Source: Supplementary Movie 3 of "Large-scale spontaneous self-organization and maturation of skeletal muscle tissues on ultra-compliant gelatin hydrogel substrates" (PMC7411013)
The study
The authors grow C2C12 mouse myoblasts on flat, isotropic gelatin gels cross-linked with the enzyme transglutaminase (TG). They vary gelatin and TG content to change stiffness, let the cells fuse into myotubes, and examine alignment, length and functional maturity.

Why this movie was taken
It is one of a set filming live myotubes on gels of different stiffness. This one is the stiffest of the three compared, called 'hard' (10% w/v gelatin, 10 U/ml TG, Young's modulus about 20 kPa), at day 12 of differentiation. Cells were seeded at 15,000 per cm², grown for 2 days, then switched to low-serum differentiation medium. Single-panel bright-field (transmitted light) view in greyscale; no fluorescent marker. The identification follows the caption number and file order; no condition is printed in the frames. Scale bar 1000 µm. No clock is printed and the frame interval is not stated.

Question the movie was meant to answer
Do unstimulated myotubes on this gel show any movement, and if so, where, when and how coordinated across the field?

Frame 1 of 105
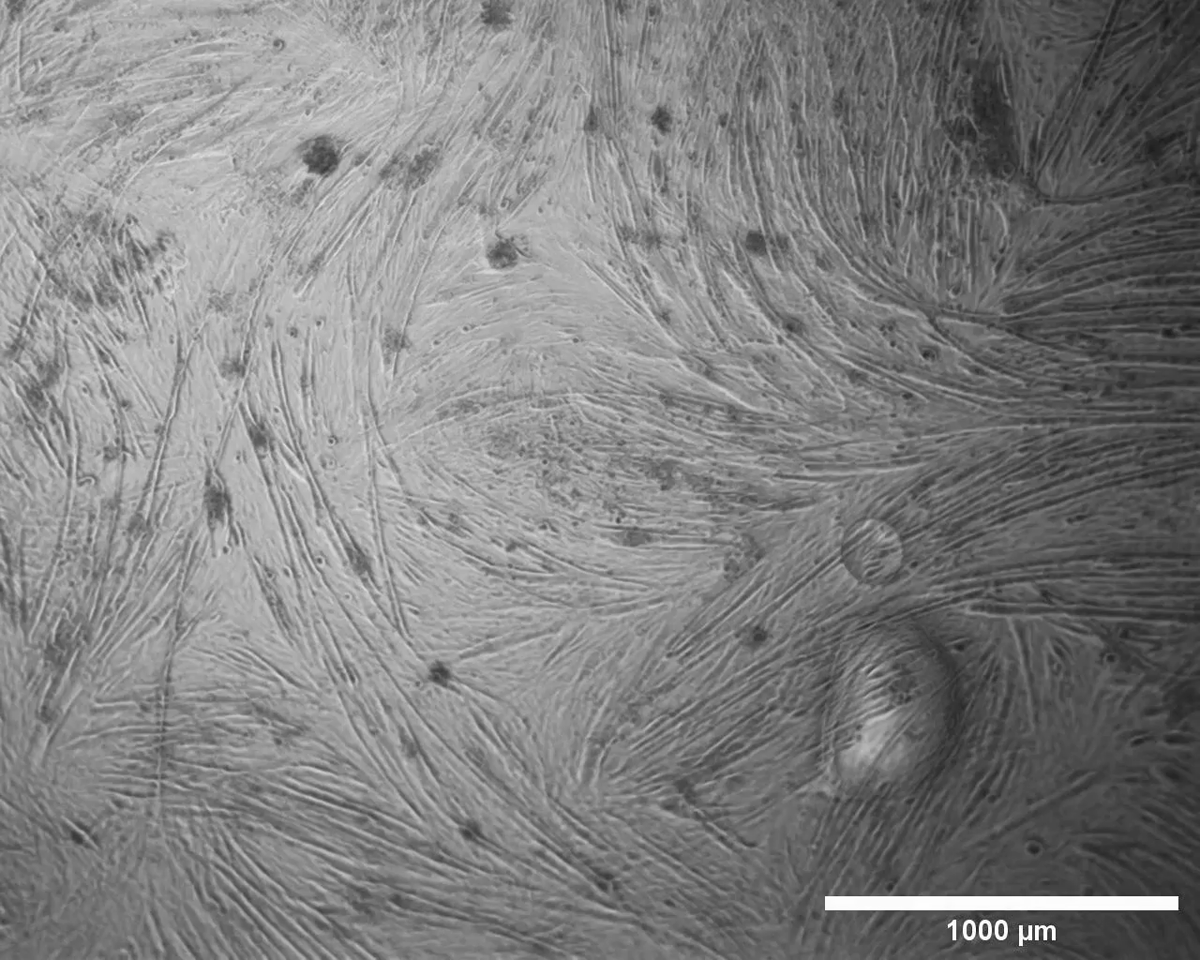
C2C12 myoblasts have built a near-confluent muscle sheet here. After serum withdrawal, these cells leave the cell cycle and fuse end to end and side to side into multinucleated myotubes, which then assemble actin-myosin sarcomeres. The long, parallel, refractile cells, many spanning several hundred micrometres, fit myotubes at day 12, although nuclei and striations cannot be resolved at this magnification.

The myotubes align with their neighbours over hundreds of micrometres, but the direction turns from one domain to the next, with curved bundles converging into a common tract and other domains meeting at steep angles. Because the gel is isotropic, this order probably arises from crowding and contact guidance between elongated cells. The scattered dark clumps are probably rounded or dying cells, or piled-up cells.

In mature myotubes, calcium released from the sarcoplasmic reticulum lets myosin pull on actin, and integrin adhesions pass that force to the gel. Spontaneous depolarisation or calcium release can trigger this without a nerve or electrode. The movie tests whether that happens here and whether neighbours act together; a roughly 20 kPa gel should yield less to a given force than softer ones. A single frame shows architecture only, so contraction cannot yet be judged.

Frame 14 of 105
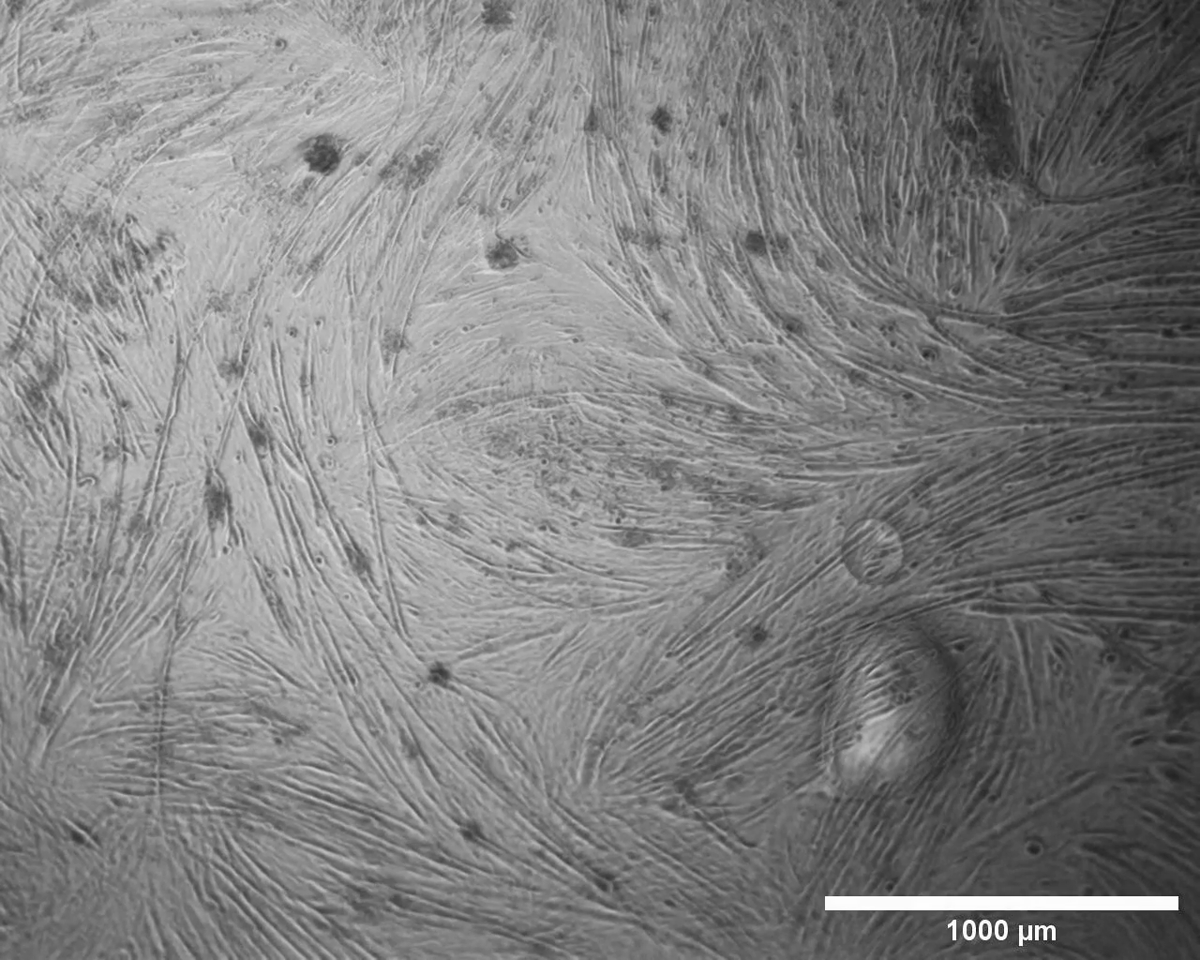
The myotube sheet contracts spontaneously and repeatedly over this interval. It is already shortening at frame 1, is relaxed by frame 4, shortens again at frames 5-6, rests through frames 8-10, and shortens once more at frames 11-12 before relaxing by frame 14. The large dark clump on the sparser side is pulled about 8-9 µm from its resting place and the domain at the far end of that side 12 µm or more, then both return.

The central swirl shows where force arises: its two ends, about 1.1 mm apart, draw together by about 15 µm and part again. Approaching ends mean active shortening of the bundles between them, which stage drift could not produce. Shortening mostly takes one frame and recovery two or three, as expected when calcium released from the sarcoplasmic reticulum switches myosin on quickly and is pumped back more slowly; calcium itself is not imaged. In aneural mouse primary myotubes, such contractions follow spontaneous changes in intracellular calcium (PMC6190753).

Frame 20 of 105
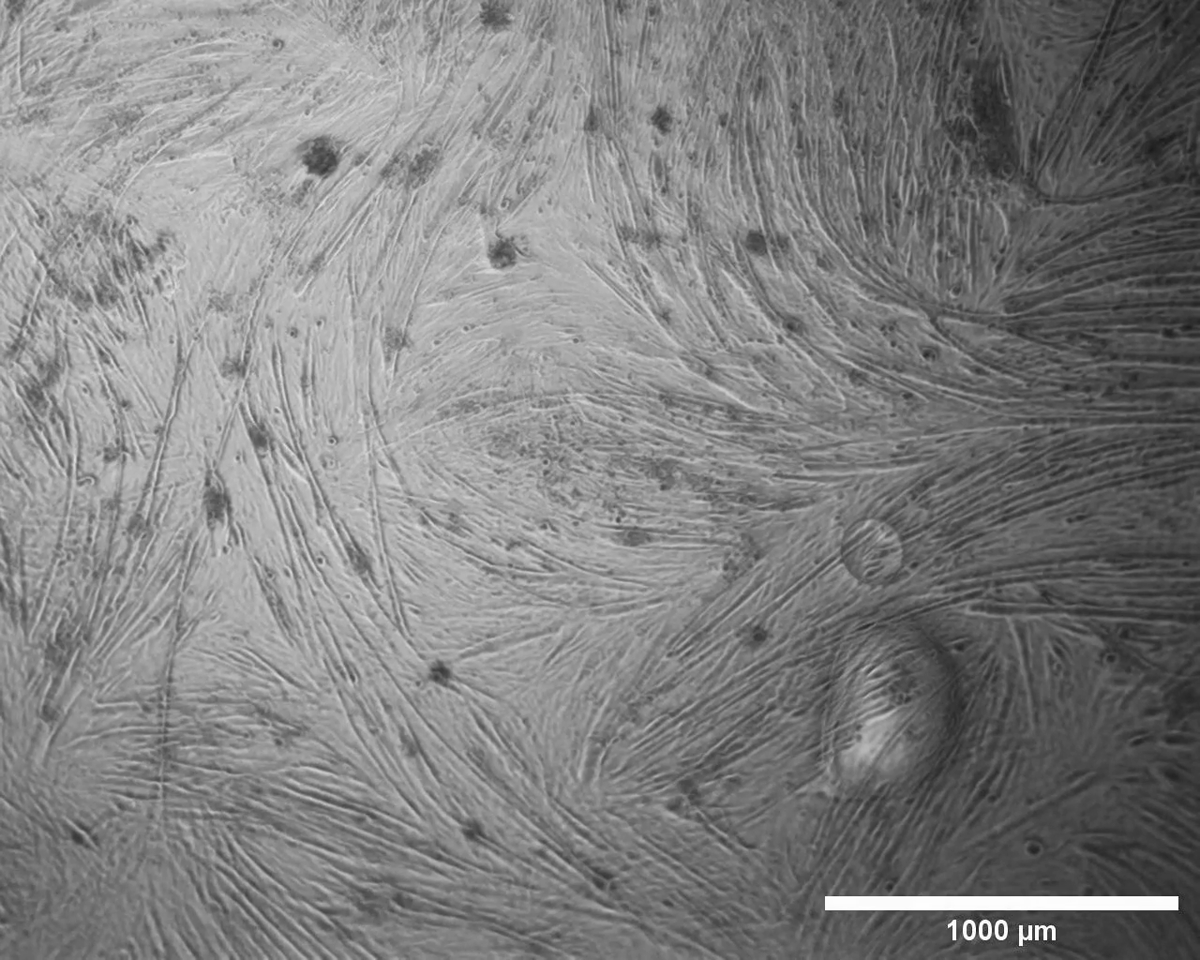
The sheet contracts twice more, at frame 16 and again at frames 19-20, and frame 20 catches it shortened. The long, isolated process is pulled about 10 µm sideways toward the dense bundles, while the large dark clump is pulled about 9 µm roughly the other way. The swirl shortens by about 13-15 µm each time, and it relaxes almost completely between the two beats, by frame 18.

The same cells move by similar distances in each beat, so the same population of myotubes is probably recruited each time. That coordination needs explaining, because skeletal myotubes lose the main cardiac gap-junction protein, connexin 43, as they differentiate (PMC1513252). Yet cultured rat myotubes can fire together and appear electrically interconnected, perhaps through incomplete fusion (PMC5095645). Shared excitation or mechanical pull could both operate here. Only three frames separate these beats, against six for the previous pair, so the rhythm is irregular.

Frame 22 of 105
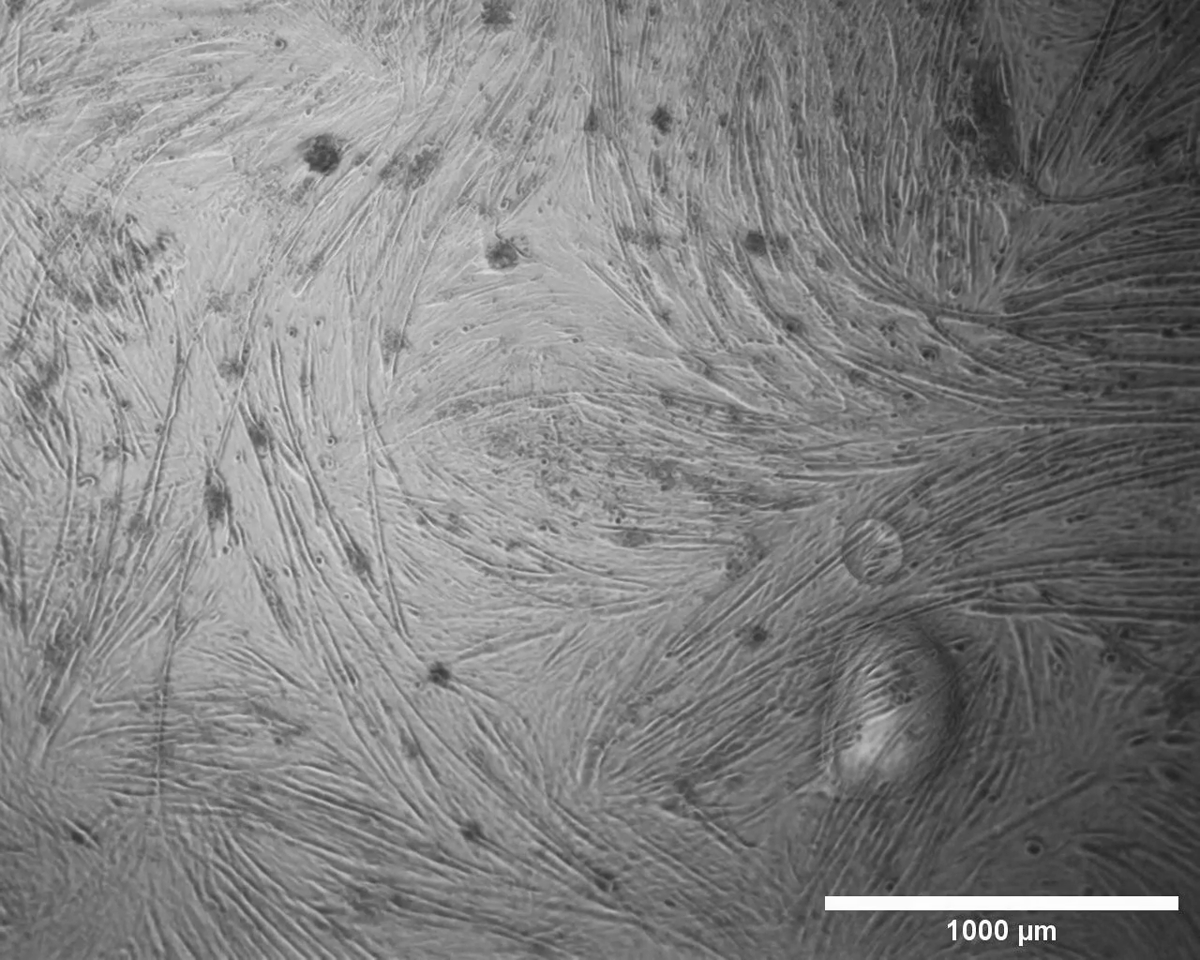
The myotube sheet relaxes from the contraction at frames 19-20. The large dark clump returns by about 8 µm and the long, isolated process moves roughly 9 µm back, away from the dense bundles, while the ends of the swirl part again by about 12 µm. Most of this is done by frame 21, and only 1-2 µm remains at frame 22.

As calcium is presumably pumped back into the sarcoplasmic reticulum, cross-bridges detach and the stretched gel and neighbouring cells pull the myotubes back to length. Return to the earlier resting position argues against migration or lost adhesion. The swirl recovers earlier than the cells around the isolated process, which still hold part of their displacement at frame 21, so relaxation is slightly staggered across the sheet. The dense curved bundles farthest from the swirl hardly move, so they either do not contract or are held by their neighbours.

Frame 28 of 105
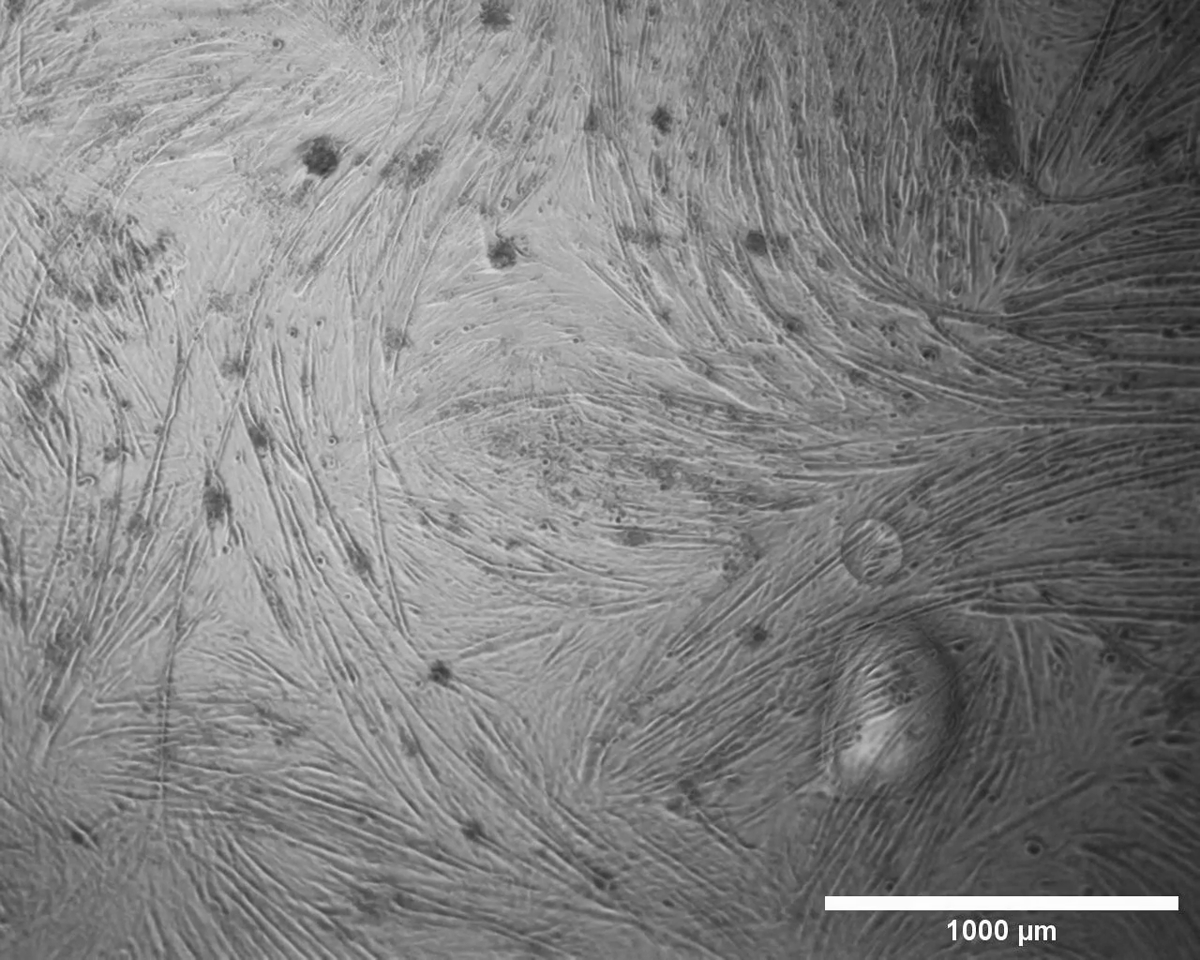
The sheet contracts twice, at frames 23-24 and 27-28, with full relaxation at frame 26, and frame 28 catches it shortened. The long, isolated process again lies about 10 µm toward the dense bundles and the large dark clump about 9 µm the other way, while the swirl shortens by roughly 13-15 µm.

Frame 23 catches the first beat early. The cells at the isolated-process end of the sparser side have made about two-fifths of their movement and those near the large dark clump a little less, while the swirl has barely begun. Activity therefore reaches different myotubes at different moments within about one frame, beginning in this beat toward the isolated process. A spreading excitation would produce such a sequence, although a shared trigger with unequal delays is also possible. The repeated, complete return shows that each event is a brief twitch that the gel and neighbours reverse elastically.

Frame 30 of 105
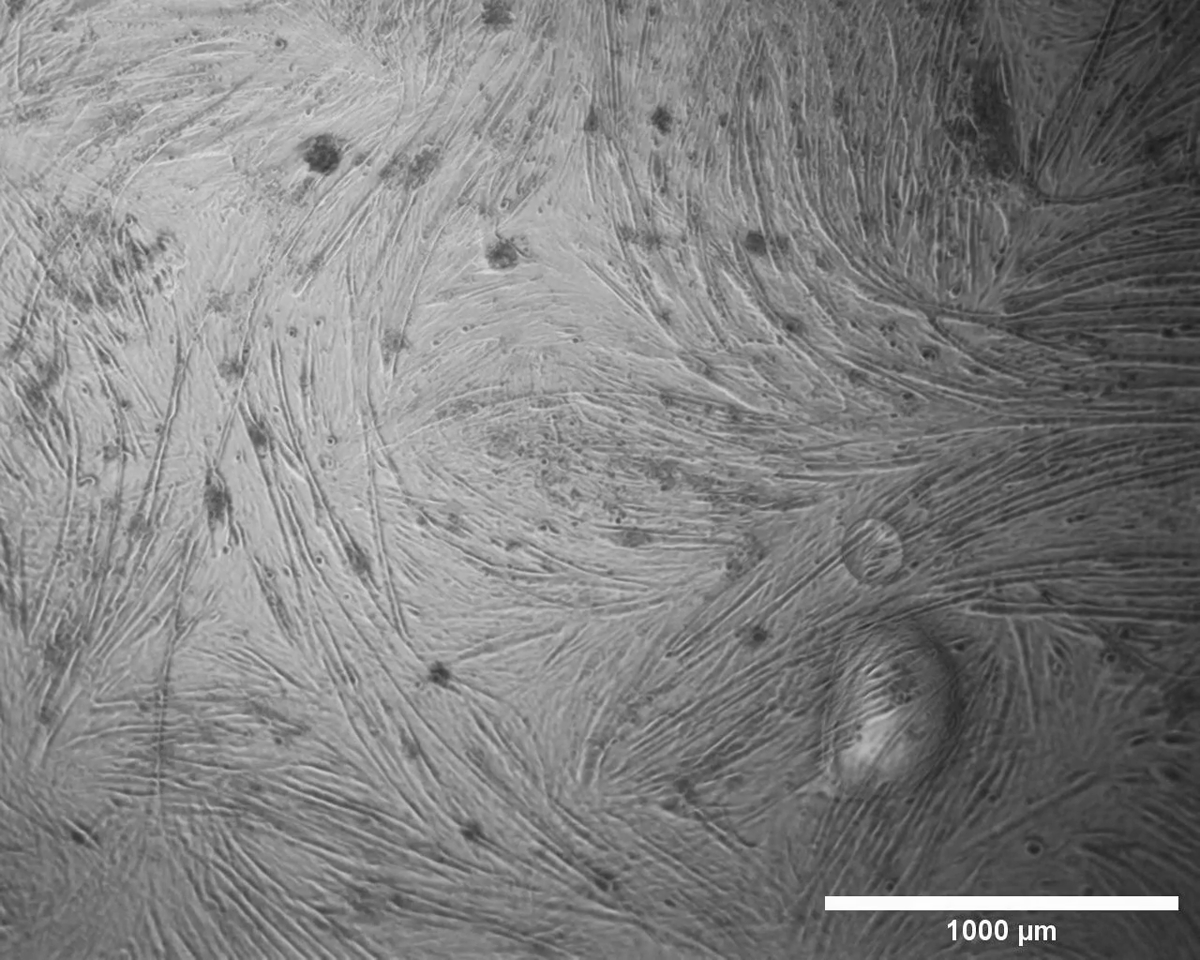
The myotube sheet relaxes after the contraction at frames 27-28. The long, isolated process moves about 9 µm back, away from the dense bundles, the large dark clump returns by about 8 µm, and the swirl regains about 12 µm, so almost everything is back at rest by frame 30.

The large clump and the process move in opposite directions because each lies on a different side of the contracting bundles, and both are released as tension falls. The clump on the thin myotube between them moves only a few micrometres, as expected near a point where opposing pulls balance. The curved bundles on the side nearest the swirl give back about 2 µm, so they take part weakly or are tugged, whereas the farthest ones stay still.

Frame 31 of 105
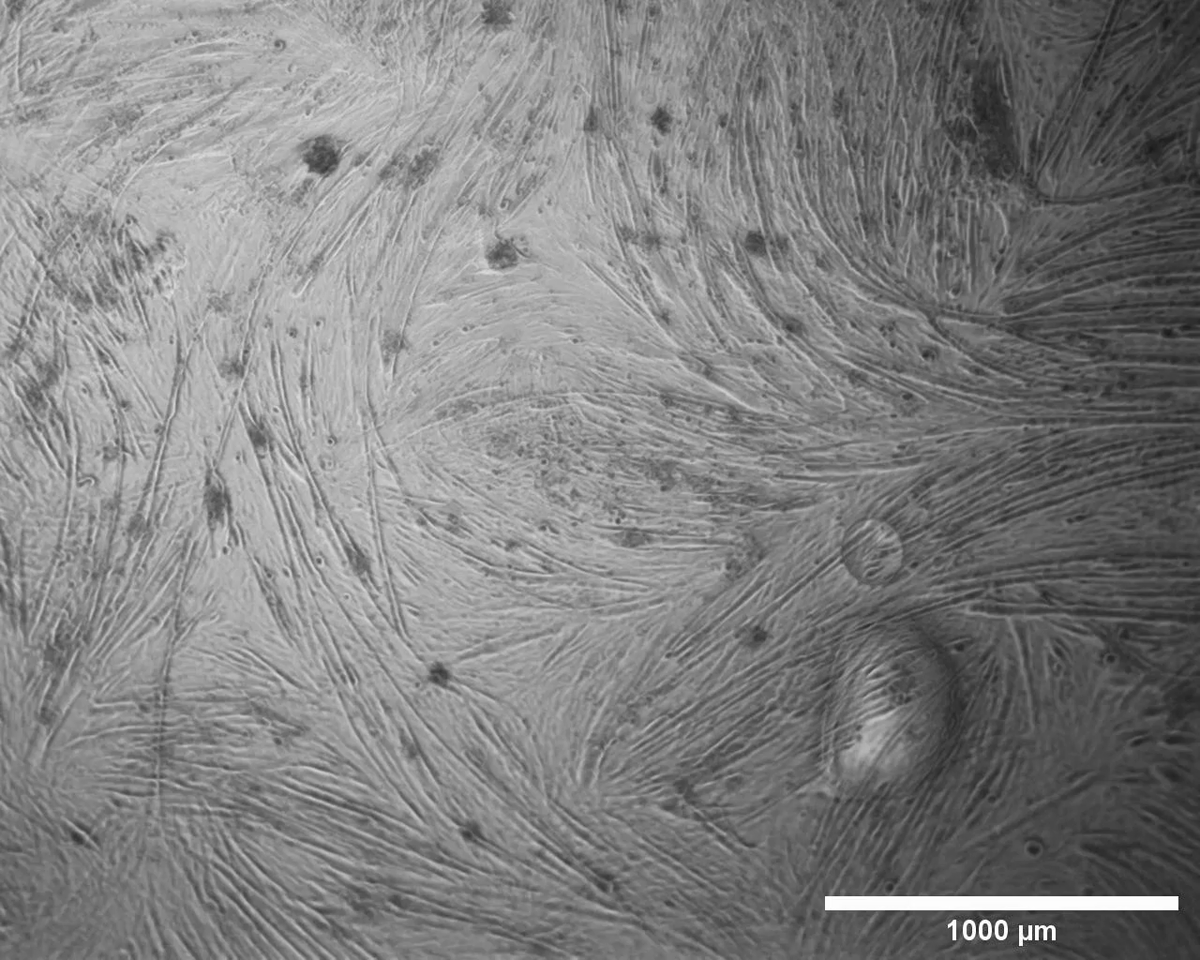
A new contraction begins in one part of the myotube sheet. Cells around the large dark clump have already been pulled about 4 µm in this single step, well above a whole-field shift of about 1 µm, while the swirl, the long, isolated process and the common tract have hardly started. The trigger therefore reached the myotubes near the clump first, opposite to the order at frame 23, when the isolated-process end led.

Different starting points fit a sheet in which more than one myotube can act as pacemaker and then excite or pull others. In aneural mouse primary cultures, spikes also start at different sites and still travel through the whole culture (PMC6190753). Transmitted light cannot tell whether membrane depolarisation, calcium or mechanical pull carries the signal here.

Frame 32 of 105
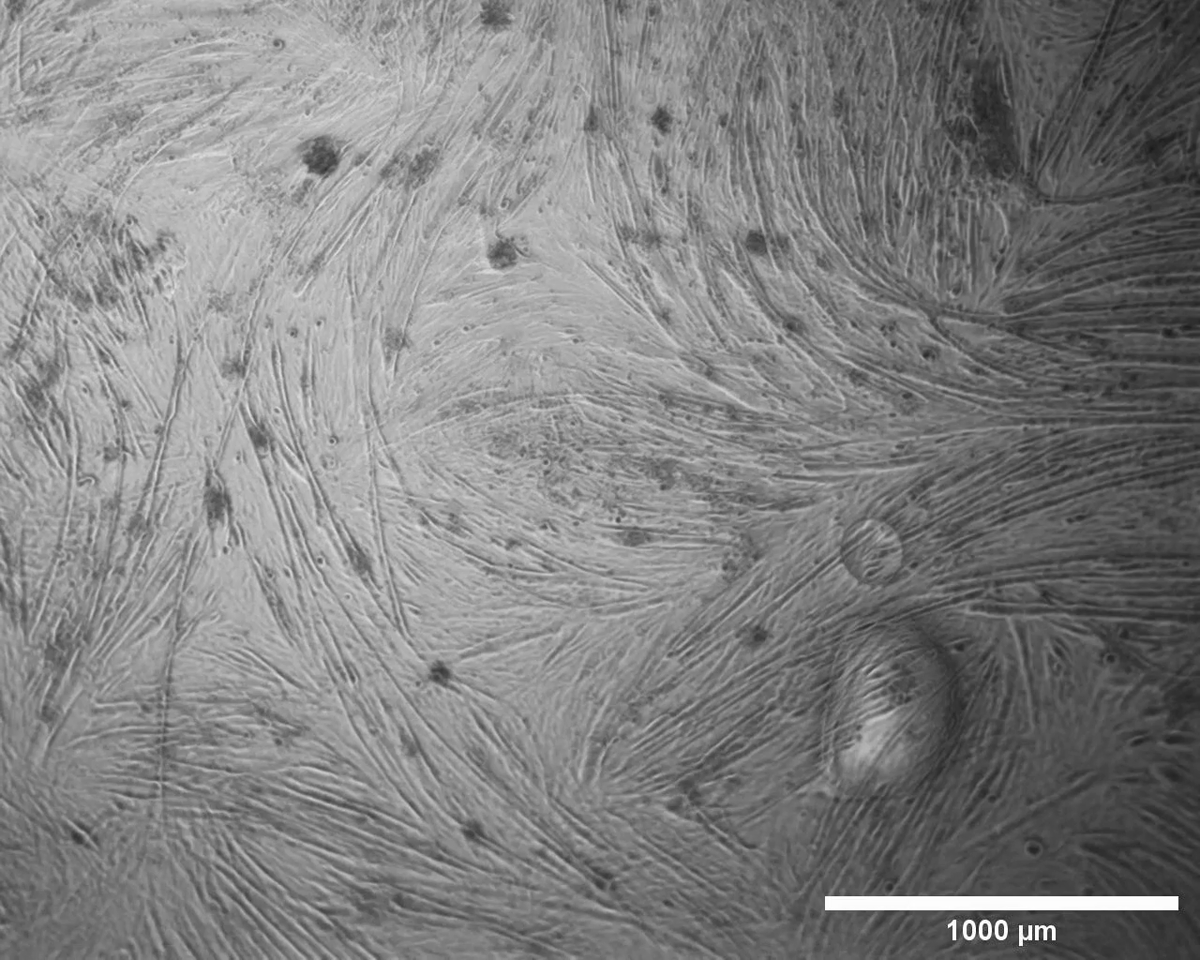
The contraction that began near the large dark clump now involves most of the sparser side and the swirl. In this one step the swirl shortens by about 13 µm, the long, isolated process moves about 6-7 µm toward the dense bundles, and the free myotube end beside the swirl is pulled about 5 µm. The large clump, which started earlier, gains only another 2 µm or so.

The swirl's far end and the base of the common tract are drawn back toward the swirl, the base by about 5 µm, so the tract is loaded as well. The inner curved bundles move about 2 µm and the outermost hardly at all. The sequence from clump to swirl fits excitation spreading between myotubes, with passive tugging carrying motion into cells that may not be firing. Near-simultaneous shortening over more than a millimetre is coordinated activity, though not equal everywhere.

